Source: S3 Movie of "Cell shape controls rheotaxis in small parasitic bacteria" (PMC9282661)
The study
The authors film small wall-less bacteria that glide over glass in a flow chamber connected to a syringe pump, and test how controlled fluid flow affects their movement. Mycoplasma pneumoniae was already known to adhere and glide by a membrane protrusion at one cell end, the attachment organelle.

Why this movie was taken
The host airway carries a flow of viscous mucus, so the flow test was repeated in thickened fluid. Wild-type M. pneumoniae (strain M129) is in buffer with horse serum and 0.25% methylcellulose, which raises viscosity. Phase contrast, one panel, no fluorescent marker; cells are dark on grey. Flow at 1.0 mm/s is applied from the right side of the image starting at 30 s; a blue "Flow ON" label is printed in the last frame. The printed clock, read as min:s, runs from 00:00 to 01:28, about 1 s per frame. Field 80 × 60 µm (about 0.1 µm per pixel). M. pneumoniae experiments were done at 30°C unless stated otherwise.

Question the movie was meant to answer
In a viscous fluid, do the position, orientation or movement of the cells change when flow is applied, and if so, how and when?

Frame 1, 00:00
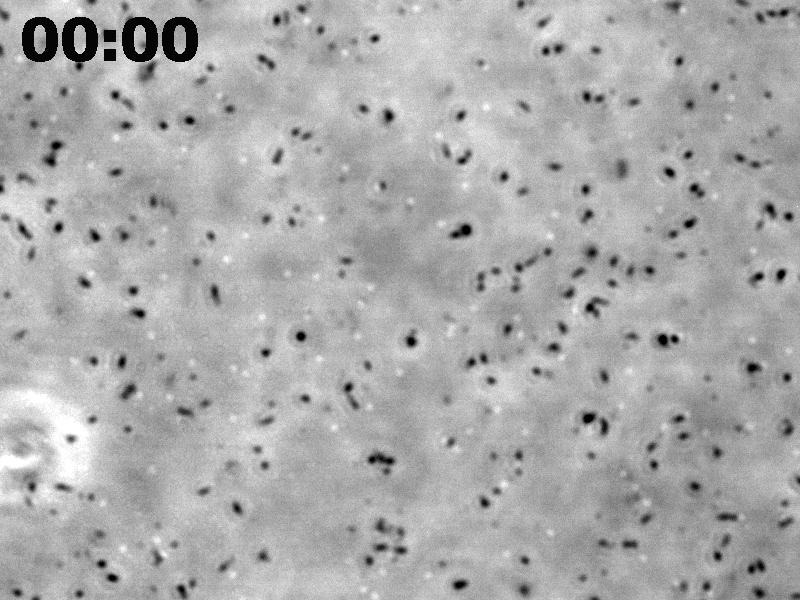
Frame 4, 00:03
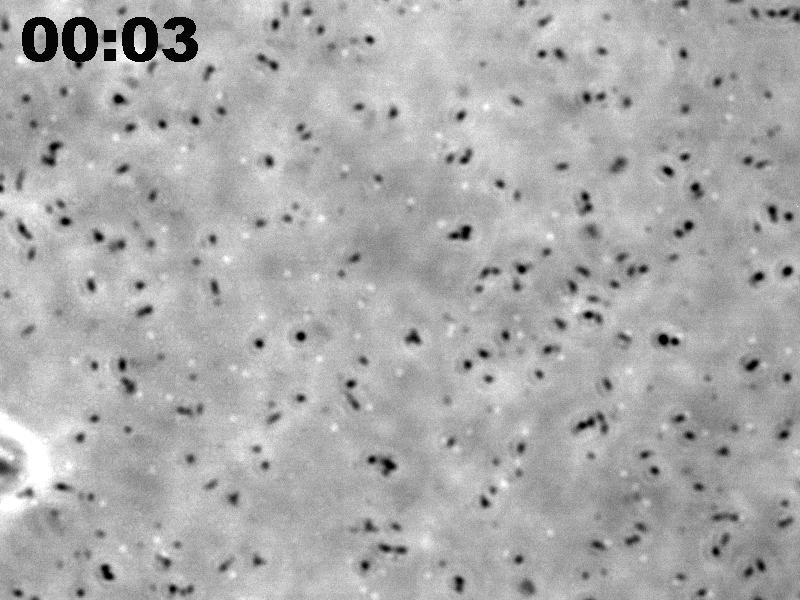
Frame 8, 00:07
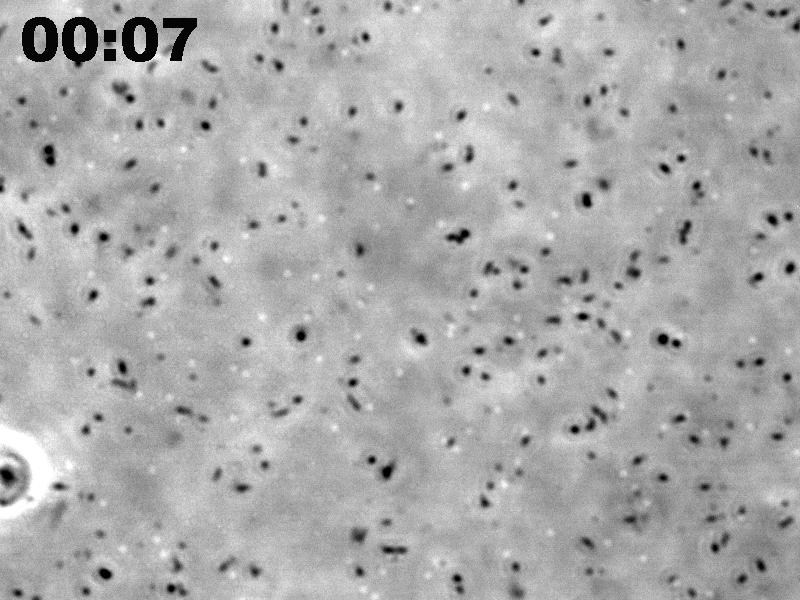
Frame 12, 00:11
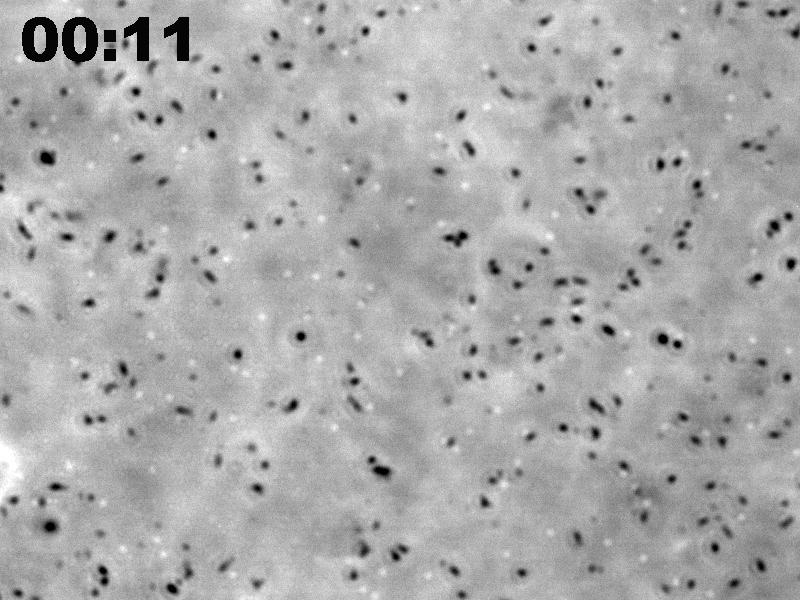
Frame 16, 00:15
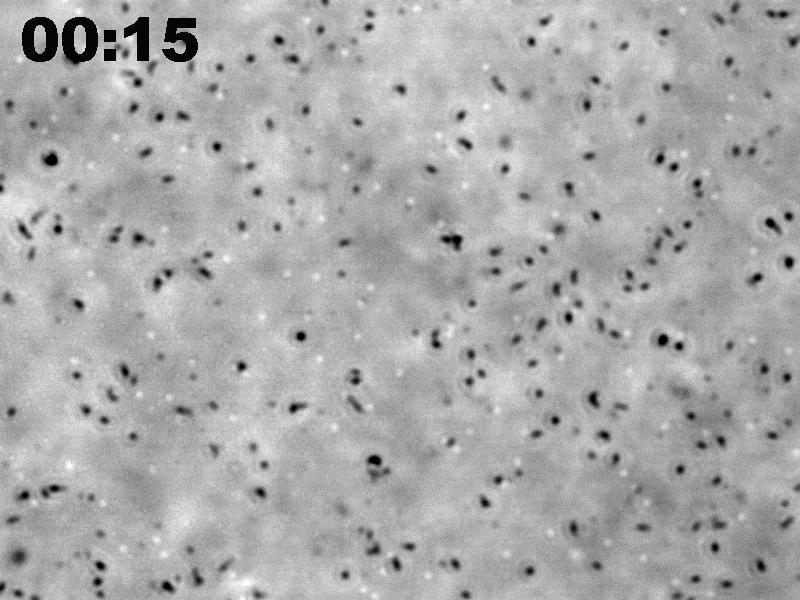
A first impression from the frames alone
Flow cuts gliding speed about fivefold in thick fluid, although cells at the same flow speed without methylcellulose hardly slow. Frames: a typical cell falls from about 0.13 µm/s before flow to a few hundredths of a µm/s afterwards. The companion movie without added viscosity, as noted in the summary, shows alignment and upstream movement with little slowing. Established: drag scales with viscosity at a given shear, and load is reported to shorten propulsion steps in this organism. Inference: viscosity moves the cells along a load–speed curve toward stall, so strong mucus flow may hold cells aligned and in place rather than let them climb. Cooling by incoming fluid or a change of surface could also slow gliding, but the thinner-fluid movie argues against an effect of flow alone.

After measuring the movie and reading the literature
Flow nearly stalls gliding bacteria in thick fluid
When fluid flowed past gliding Mycoplasma pneumoniae in thickened buffer, 78 of 79 followed cells slowed, typically to one fifth of their speed, while cells in thin buffer at the same nominal flow speed barely slowed, which is the result the paper itself plots.

Mycoplasma pneumoniae crawls on glass by an organelle at one pole. The first reader claimed that flow in thickened buffer cuts crawling speed about fivefold, while thin buffer at the same flow speed shows little slowing. Three things the causal part needs cannot be tested here: recovery when flow stops in thick fluid, measured wall stress, and temperature.

The observation holds. Of 79 moving tracks followed across the switch, 78 slowed and 68 fell below half their speed; the median went from 0.153 to 0.034 µm/s, ratio 0.20 (0.18-0.24). Pairing two periods before flow gives 0.92, so this is not ordinary variation. The number of nearly still objects rose from 49-54 of 178-185 to 122-124 of 198-210. Focus failed for about ten frames after onset but recovered at frame 47, so the later state is sound and the onset timing is not. In thin buffer at the same nominal speed, 38 of 59 slowed, but only to 0.91. The FH strain in thin buffer at 1.7 mm/s slowed in 33 of 33 tracks, to 0.46. In 0.5% methylcellulose at 3.2 mm/s relative speed fell from about 0.06 to 0.01 µm/s, after removing shared motion that could include real gliding.

The likeliest cause is load from thicker fluid pulling on the cell, but this is inferred. In its favour, cells in methylcellulose without flow still glide at about 0.16 µm/s, so thickener alone does not stall them, and the buffer line of velocity against flow speed reaches 0.04 µm/s at about 3.6 mm/s. Against a simple version, larger objects slow more in all three movies, not only in thick fluid, and slowing continued after frame 50 in thick fluid (ratio 0.76) but not in the thin-buffer control (1.02). The paper's viscosity for 0.5% methylcellulose also puts its still-climbing 40% beyond the buffer stall. Binding changes or cooling could add to load.

None of this is new. Fig 3C plots about 0.23, 0.04 and 0.03 µm/s at 0, 0.25 and 0.5% methylcellulose and Fig 3B the rise in stationary cells; the text states the large effect. PMC8498583 measured this motor's stall force and load-shortened steps. What remains is a no-flow, same-cell baseline in thick fluid, from one movie.

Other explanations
Surface or binding change under flow, acting with load (about 15%): continued slowing after frame 50 in S3 and S2 but not S1 leaves room for it; MC recovery untested. Part of the 0.76 ratio may be threshold selection.
Cooling by incoming fluid (about 5%): S1 hardly slows at the same nominal flow and the room was heated to 30°C; temperature in this run was not recorded and S2 Fig could not be opened.
Actual flow faster than nominal in S3 (about 5%): would give the same result; S1 Fig calibration was not available.
Viscosity alone: not sufficient, cells in MC glide at about 0.16 µm/s before flow. It may still contribute to the lower start speed than S1, though batch also differs.
Tracking, focus or drift artefact: rejected for the plateau; same tracker finds 0.91 in S1, and baseline pairing gives 0.92 in S3.

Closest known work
Nearest: PMC9282661 (source, opened): same movie and comparison, Fig 3C. Left as new: only the no-flow baseline in MC and the same-cell pairing.
PMC8498583 (opened at passages): M129 stall force 23.7 pN and load-shortened steps by optical tweezers; same idea of load on this motor, but a trapped bead, no flow and no MC found in the passages.
Not opened, search openings only: PMC4937208 (M. mobile directed detachment) and PMC4031982 (sperm rheotaxis over shear and viscosity).

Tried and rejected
Size as evidence for drag: in S3 upstream speed against area rho -0.24, p=0.03, against length -0.21, p=0.056 (n=86); in S1 -0.10, p=0.40 (n=75); but paired ratio against size is negative in all three movies, so it was dropped as support.
Steady plateau: S3 long tracks 0.033 to 0.028 µm/s, p=0.065, n=66; S2 0.087 to 0.069, p=0.0005, n=30; S1 no decline; pairing in a check shows further slowing in S3. A fully steady plateau is not claimed.
Downstream slipping in S3: 2.7% of 182 long tracks faster than 0.01 µm/s, within speck noise.
No slowing at all in S1: not claimed, since 38 of 59 slow slightly and movers fall from 0.27 to about 0.225 on 6-s fits.
S4 without drift removal: unusable.

